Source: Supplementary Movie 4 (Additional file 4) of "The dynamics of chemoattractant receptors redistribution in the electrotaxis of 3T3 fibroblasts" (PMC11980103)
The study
The authors place cultured mouse 3T3 fibroblasts on glass in a chamber, apply a direct current electric field, reverse its polarity, and examine what membrane receptors and ion channels do in the cells' response.

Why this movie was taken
It accompanies the description of how cell shape responds to the field, by looking at the cell's contacts with the glass. The cell expresses mEmerald-Vinculin, a fluorescent marker of focal adhesions. The same marker is shown in two overlaid channels: green is epifluorescence (the whole cell), red is TIRF (only the part next to the glass), so signal strong in both looks yellow to orange. One panel, one frame per minute for 2 h 30 min, clock in hrs:min. First 10 min without field; then 3 V/cm with the cathode on the right for 100 min; then reversed, cathode on the left, for the last 40 min. The − and + signs mark cathode and anode. Scale bar 25 µm.

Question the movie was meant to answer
Do the cell's outline and focal adhesions change when the field is applied and when it is reversed, and if so where and how soon?

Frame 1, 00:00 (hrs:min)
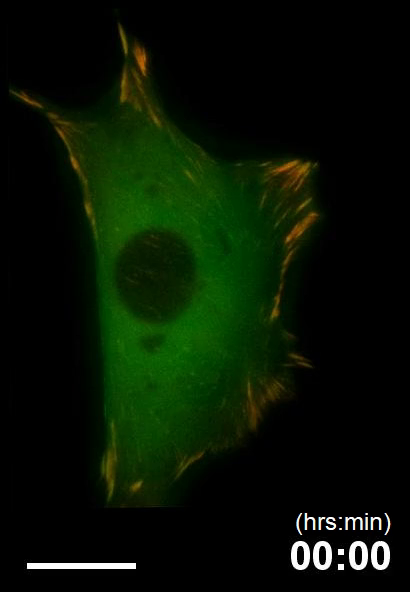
This fibroblast grips the glass through focal adhesions, where integrins bind matrix outside and link through talin and vinculin to actin bundles inside. In general, myosin pulling on those bundles stretches talin and exposes sites that recruit vinculin, so mEmerald-Vinculin marks adhesions that are engaged and usually under load. A cell advances where actin polymerisation pushes the membrane out and new adhesions hold it, and withdraws where contraction outpaces grip. The experiment asks whether a DC field can bias that balance toward one side, and whether reversing the field re-biases it.

No field is on yet, so this is the cell's own baseline. It is well spread, with a large cytosolic vinculin reserve that is largely excluded from the nucleus. Elongated adhesions, strong in TIRF, cluster at the corners and along parts of the edge, and the concave margins between corners suggest contractile tension between anchor points. The flank that will first face the cathode already carries fans of adhesions at two broad corners, while the opposite flank beside and below the nucleus is smooth and nearly free of them. The cell is therefore asymmetric before stimulation, so later growth on the cathodal side must be judged against this head start. One frame cannot show which edges are moving.

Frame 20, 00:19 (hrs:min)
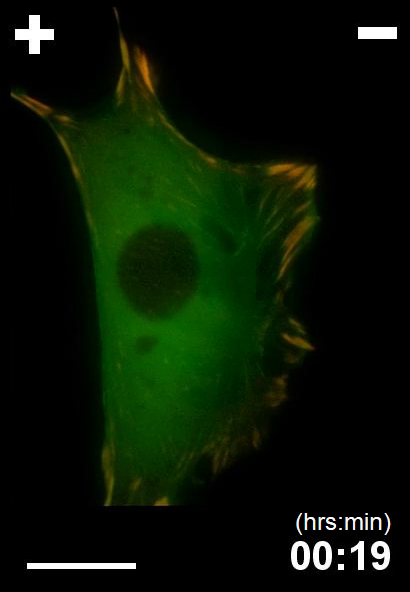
Over its first nine minutes or so of field, the fibroblast carries on exchanging adhesions along its cathodal flank without yet moving as a whole; the nucleus and smooth anodal flank stay within about 0.5 µm of where they were. The adhesion band on the concave cathodal margin had been strengthening until about 00:08. It weakens slightly from 00:09, then thins and breaks up, losing roughly 40% of its near-glass vinculin by 00:19, while the main adhesion on the small projection beyond it enlarges. The lower cathodal fan also turns over, with new plaques appearing farther out along its edge. This fits actin-driven protrusion moving past an old contractile margin, whose adhesions probably lose tension and release vinculin. Dimmer cytoplasm behind this edge suggests the cell is thin there.

The field cannot take all the credit. The projection was growing and the lower fan remodelling by 00:06, and the band had begun to weaken at about the moment of onset (the movie's polarity marks appear only at 00:12). Only its steeper loss after 00:12 is a candidate response. Vinculin also fades along the upper anodal margin, but that began with the first minutes and a fifth had gone before the field. Bleaching is an unlikely cause, since adhesions at the top fork and upper cathodal corner kept their intensity.

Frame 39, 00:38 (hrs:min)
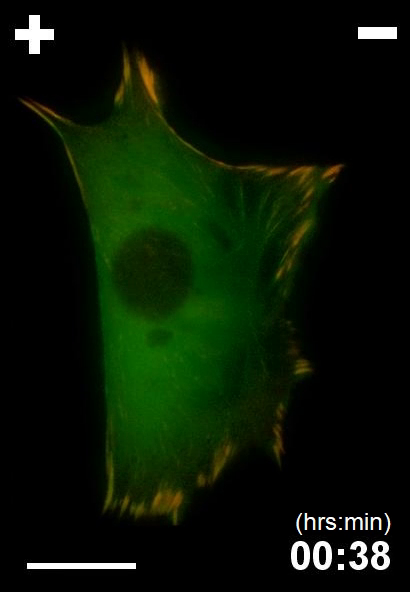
Between about 9 and 28 minutes of field, the fibroblast gains ground toward the cathode at isolated points, not along a continuous front. At the already anchored upper cathodal corner, a thin spike appears by 00:28–00:29. By 00:31 it reaches about 6 µm and thin membrane spreads around it, and by 00:32 it carries a new vinculin plaque; it then holds that length to 00:38. Lower on this flank, diffuse plaques fade while small adhesions appear farther out at 00:28–00:32, then line up along a new pointed corner. The large adhesion on the middle projection breaks into smaller ones. Probably actin pushes a spike out from an anchored base, nascent adhesions catch it, and myosin tension matures those that hold while drawing in the margin between them.

The anodal side yields little. Its upper tail thins, but the tail's tip lies at the image border until about 00:36, so earlier sliding cannot be judged; the fine fibre at the top shortens. The nucleus drifts about 1 µm toward the anode if anything, so the body is not yet following. The adhesions along the lowest border were cropped until 00:23 and are not necessarily new. The cathodal bias is clearer, though it still builds on pre-existing corners.

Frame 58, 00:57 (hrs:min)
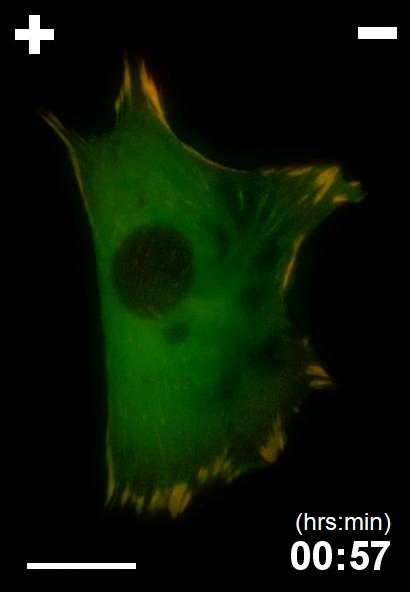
Between about 28 and 47 minutes of field, the fibroblast extends its cathodal points from anchored bases, while its anodal tail begins to let go. At the upper cathodal corner, small plaques merge into one large vinculin-rich adhesion by about 00:48. A thin spike leaves its lower side at 00:50–00:51, and a new lobe then pushes about 5 µm past it, gaining its own adhesions by 00:54. The middle projection does much the same: its plaque has been in place since about 00:32, a thin spike leaves it by 00:46, and strong plaques then form about 5 µm beyond its old tip. The plaques between these points are reduced to one long streak along an increasingly concave edge, probably a contractile bundle strung between firm anchors.

The upper anodal tail shortens steadily by about 6 µm, its adhesion fading but still present at the tip, so it probably slides under tension rather than snapping free. The top fork begins to withdraw too, by about 1.5–2 µm. The smooth anodal flank and the nucleus hold their places. The fibroblast is therefore reshaping toward the cathode more than migrating, and without an unstimulated control the field's share remains uncertain.

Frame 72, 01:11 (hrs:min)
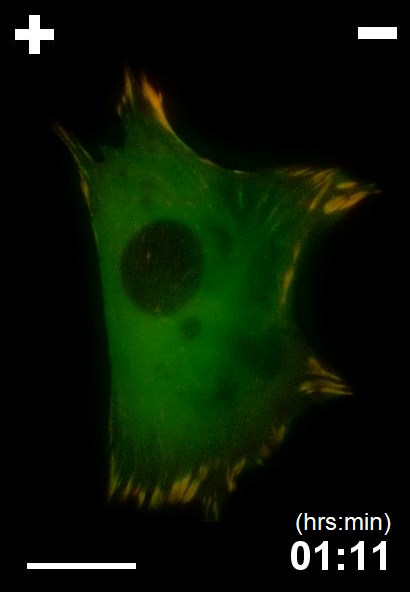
Between about 47 and 61 minutes of field, the fibroblast begins to shift its body as well as its edges. The nucleus drifts steadily about 2 µm toward the cathode, and the small vinculin-excluding organelle beside it moves too. The streak on the concave cathodal edge stays in place, so this is not stage drift. Tension from cathodal anchors, with weaker rear grip, probably pulls the cell contents forward.

At the upper cathodal corner, plaques again enlarge and draw together before a fine tip extends around 01:11. At the middle projection, reinforcement and extension rise together: from plaques already strong at 00:57, it lengthens by about 4 µm to 01:08 while its near-glass vinculin grows by nearly half, in long adhesions that reach into the new tip.

The upper anodal tail retracts another 4 µm or so while adhesions strengthen near its base, and the top fork's withdrawal quickens to about 3 µm. The large lower cathodal plaque disperses, while a small lobe emerges from the bottom edge around 01:05 and gains adhesions by 01:09. That lobe points across the field, so cathodal bias has not abolished protrusion elsewhere.

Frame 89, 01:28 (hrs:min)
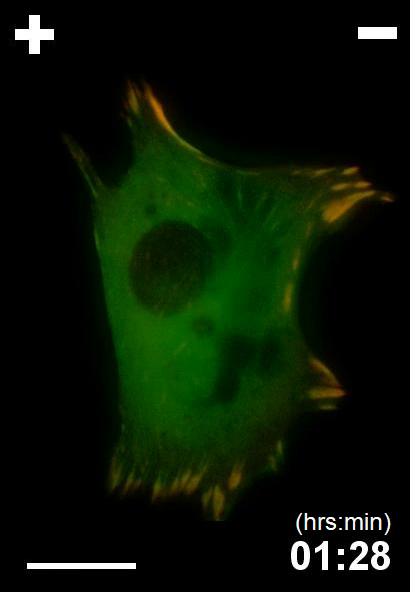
Between about 61 and 78 minutes of field, the fibroblast's smooth anodal flank starts to follow the front. Its lower half moves inward by about 2.5 µm, while the corner adhesions beneath it hold. The nucleus advances another 2 µm, so contraction is probably drawing the poorly anchored rear forward. The anodal tail shortens by about 3 µm and the recently strengthened adhesions at its base lose vinculin, as if unloading or disassembling. The top fork also shortens by about 2.5 µm, and its adhesions, though still prominent, lose about a quarter of their near-glass vinculin, so it too is starting to weaken.

At the upper cathodal corner, adhesions consolidate until about 01:22 before a fine tip extends some 3–4 µm by 01:25, again protruding from a reinforced anchor. The middle projection gains no ground, but broadens with a new adhesion below, and reaches its greatest vinculin content near 01:23–01:28. Along the lower cathodal margin, old plaques fade until about 01:23, then new ones form farther out. The bottom lobe's adhesions mature, so cross-field anchoring persists. Sharpening dark areas behind the middle projection may be thin cytoplasm or vinculin-excluding organelles.

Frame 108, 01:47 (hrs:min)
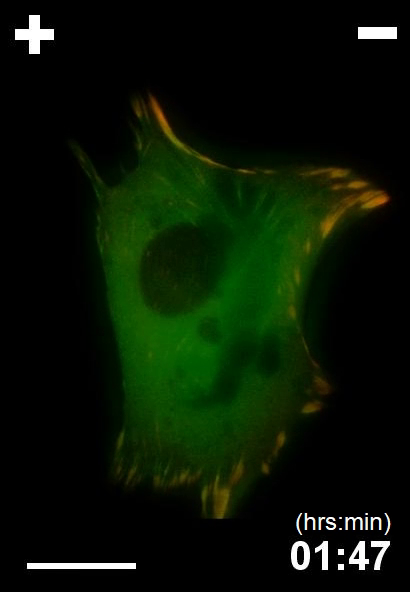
Between about 78 and 97 minutes of field, the fibroblast turns the narrow tip at its upper cathodal corner into a firm anchor while giving up its middle projection. That tip gains no length, but vinculin fills it steadily, doubling by about 01:36 to form a large plaque at its end. The adhesion behind it narrows, probably as load moves forward. The middle projection withdraws steadily by about 3–4 µm and loses nearly half its near-glass vinculin, its long adhesions shrinking into small patches. The concave edge between them advances, by about 3 µm next to the upper corner and 1 µm or less next to the projection, its streak breaking up as small adhesions appear just inside. The front is therefore smoothing, with grip reallocated rather than gained everywhere. Below, new plaques on the lower cathodal margin strengthen throughout the interval.

The nucleus advances another 2–2.5 µm, while the anodal tail and top fork each shorten by about 2.5–3 µm; the fork's outer prong loses most of its vinculin. Adhesions along the lower anodal border now shrink as that edge draws in, but the bottom lobe stays anchored. Rear release is spreading, still by gradual sliding rather than detachment.

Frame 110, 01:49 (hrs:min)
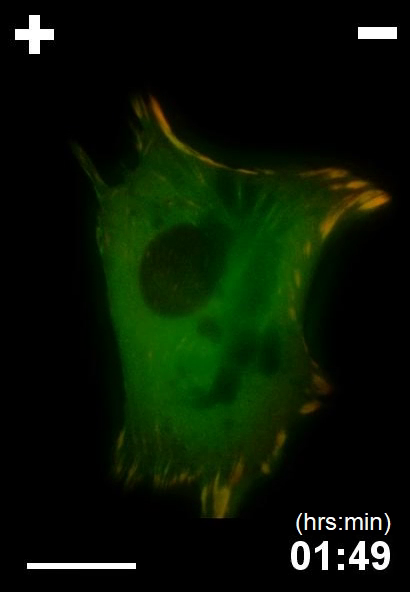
The fibroblast holds its cathode-biased arrangement through these last two minutes before the scheduled reversal. The nucleus, anodal flank, top fork and concave edges keep their places, and the same vinculin plaques remain at the upper cathodal corner, now the strongest grip on this side. The only clear change is internal: the vinculin-poor areas behind the middle projection shift and become more lobed, and the small organelle beside the nucleus loses its round outline. These are probably organelles or thin regions rearranging as cytoplasm moves, not a change in adhesion.

This frame is therefore the reference for the reversal. The future cathodal flank is smooth and nearly adhesion-free along most of its length, with grip mainly in its thin, retracting tail and at its lower corner. A reversed response would probably require new adhesions there as well as unloading of the mature anchors opposite, so established adhesions could delay turning even if field sensing is rapid.

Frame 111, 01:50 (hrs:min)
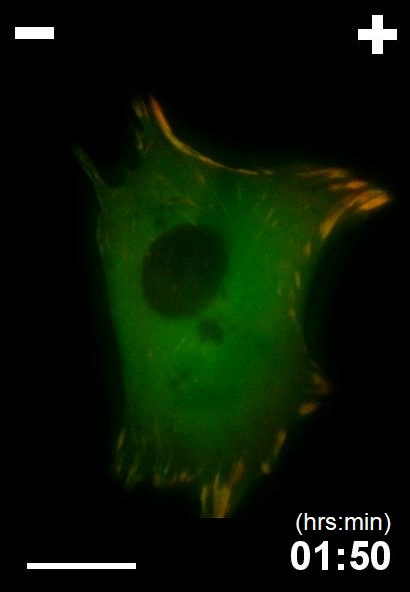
The fibroblast has just met the reversed field, and its grip and outline still reflect the old polarity. The strong vinculin anchors at the upper corner now face the anode and keep their shape. The new cathodal flank remains smooth, with no new adhesions or protrusion, and the tail on that side is almost unchanged. Any field sensing within this first minute has yet to reach the adhesion machinery visibly.

The cell interior, by contrast, changes abruptly: within one minute vinculin signal fills the large poor areas behind the middle projection, beside the nucleus and beneath the top margin, while cytoplasm on either side dims, with no change in the cell's average signal. It is about four times larger than any earlier minute-to-minute interior change. Near-glass signal rises over part of the same region. The outline, the nucleus and the individual adhesions stay fairly sharp, so a focus shift alone is unlikely; cytoplasm has probably flowed into regions that were thin or lifted from the glass. The nucleus also shifts by about 0.6 µm, still toward the old cathode. Such rapid filling makes large, stable organelles an unlikely explanation for these areas, though the small organelle near the nucleus persists. The step coincides with the switch, but nothing here separates the field itself from fluid movement or handling at that moment.

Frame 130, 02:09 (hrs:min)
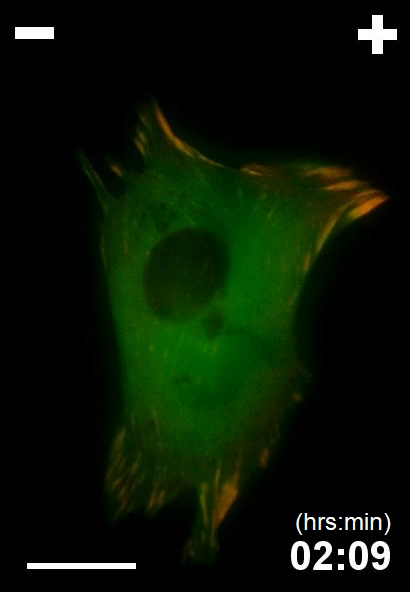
Within about 10 minutes of reversal, the fibroblast builds new grip at its lower cathodal corner while losing hold along much of its anodal flank. The corner barely changes until 01:56. At 01:57–01:58 thin, vinculin-dim membrane pushes out along the lower border, and from 01:59 adhesions lengthen into it. By 02:09 a fan of them reaches roughly 7 µm down and about 2 µm toward the cathode, so protrusion is oblique and uses an existing anchored site, as in the first field.

Opposite, the middle projection withdraws another 5 µm, continuing its earlier retreat. More telling, the concave edge above it, which had crept outward before reversal, holds until about 02:00 and then draws in by 1–2.5 µm, most next to the projection, as its small adhesions fade. The upper anodal corner still holds firmly, supporting delay by mature anchors. The nucleus drifts on toward the new anode until about 01:59, about 1.5 µm beyond its pre-switch position, then starts back, by about 0.7 µm at 02:09. The tail still shortens slightly, though a small adhesion forms beside it by about 02:03. Adhesions and body thus begin to turn within minutes of each other, after a shared lag of about 7–10 minutes.

The bottom lobe's apparent extension at 02:01 is uncropping, not growth.

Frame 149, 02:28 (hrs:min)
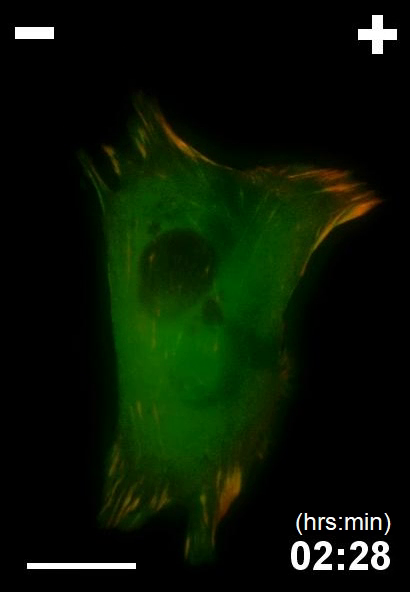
Between about 20 and 39 minutes after reversal, the fibroblast's body keeps following its adhesions toward the new cathode. The nucleus shifts about another 1.5 µm that way, steadily through the interval, although its outline shrinks as signal spreads over its lower part. At the lower cathodal corner a vinculin-dim lobe spreads to about 4 µm beyond the old edge by 02:22, then draws back slightly as long adhesions fill it, ending about 3 µm out: protrusion first, grip second.

The old rear is being re-engaged too. The tail stops shortening, the small adhesion beside it more than doubles its vinculin, and the top fork sends out a faint new tip. Streaks strengthen beneath the nucleus and cathodal body around 02:22, probably ventral adhesions, though sharper focus may contribute. They lie across the field, so tension there probably still runs along the cell's long axis.

Opposite, the concave edge retreats about 2–3 µm and the middle projection about 4 µm, while the upper anodal corner slides only about 1.5 µm, still strongly anchored. Vinculin-poor areas slowly reopen behind this edge, over minutes rather than in one step. The smooth cathodal flank advances only about 1 µm along its lower half, so repolarisation remains corner-led and incomplete.

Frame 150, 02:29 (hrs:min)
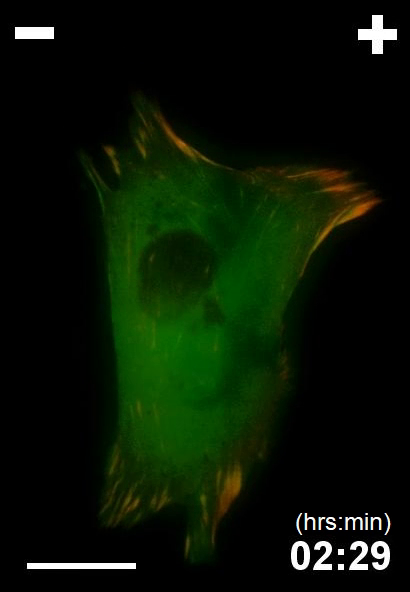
The fibroblast keeps its partly reversed arrangement through this last minute: the nucleus, the cathodal fan and the anodal edges show no displacement beyond about half a micrometre, and the vinculin plaques keep their pattern. The interior is also quiet, changing no more than in a typical minute; the vinculin-poor area near the anodal edge and the small, now irregular organelle beside the nucleus look much as they did a minute earlier. Nothing here adds to the response.

About 39 minutes after the switch, the cell therefore ends with two competing sets of anchors. The lower cathodal corner carries the newly built fan, but the upper anodal corner still has strong vinculin plaques made under the first field, and much of the cathodal flank remains smooth. Those mature anchors probably slow turning, although one cell with only ten field-free minutes cannot separate field guidance from spontaneous remodelling.

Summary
The fibroblast moves by balancing actin-driven protrusion, vinculin-bearing adhesions that hold new ground, and contraction that draws in weakly held edges. Before the field (00:00–00:10) it was already asymmetric, with more adhesions on the future cathodal flank, and was remodelling them. Under the first field it extended mainly from existing corners. The upper cathodal corner gained roughly 16 µm by 01:47, while the opposite tail slid back at least 14 µm (its tip was at the image border until about 00:36). The nucleus followed late, from about 00:57, drifting some 6 µm cathodally.

After reversal (01:50), adhesions and outline changed little until 01:56. Thin membrane then pushed out at the lower corner on the new cathodal side, and an adhesion fan filled it from 01:59; the concave edge opposite drew in from about 02:00, and the middle projection withdrew about 9 µm by the end. The nucleus drifted on until about 01:59, then turned back steadily by about 2 µm. The upper corner kept its strong plaques, leaving the cell only partly repolarised at 02:29.

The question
Partly answered. Outline and adhesions both changed after each switch, at corners rather than along whole flanks. The band on the concave cathodal margin broke up by 00:19, but was already weakening at 00:09; clear cathodal extension came at 00:28–00:32, with tail retraction prominent by 00:57. After reversal, the lower cathodal corner advanced from 01:57–01:59, and by 02:00–02:03 the anodal concave edge and the nucleus were also turning. These three reversals of direction, all about 7–13 minutes after the switch, are the strongest evidence. In a population, 3T3 cells move randomly without field and toward the cathode at 3 V/cm [PMC11231101], so the direction is as expected. Still, ten field-free minutes with ongoing remodelling, retreats that began before reversal, and a single cell prevent firm causal attribution.

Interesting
First, both cathodal points advanced alike, a thin spike leaving an established plaque and vinculin then filling it, yet their fates diverged: the upper corner kept gaining vinculin (about 50% more by 01:50 than at the start), whereas the middle projection peaked near 01:25 and lost over half before reversal. Anchors may compete for load, so one persists as another unloads. Confidence is moderate for the sequence, low for cause; co-image actin and vinculin in many cells and perturb talin–vinculin binding.

Second, after reversal the weakly held middle projection withdrew far, while the strongly anchored upper corner slid only about 2 µm. Mature adhesions may act as a mechanical memory of earlier polarity. Confidence is moderate for the contrast, low for memory, since the projection was already failing; vary first-field duration, measure traction, or locally release adhesions before reversing.

Third, vinculin-poor areas in the cell interior filled between 01:49 and 01:50, about four times any other minute's change, then slowly reopened after 02:09 while the strongest anchors held. Signal changed in both imaging modes while nucleus and adhesions stayed fairly sharp, so cytoplasm probably flowed; a focus shift alone is unlikely. The match with the switch is striking, but the study's GFP and actin movies show no step at reversal larger than their other changes, so fluid movement or handling could be responsible. Confidence is moderate for flow, low for cause; image volumetrically with an inert cytosolic dye through real and sham reversals.

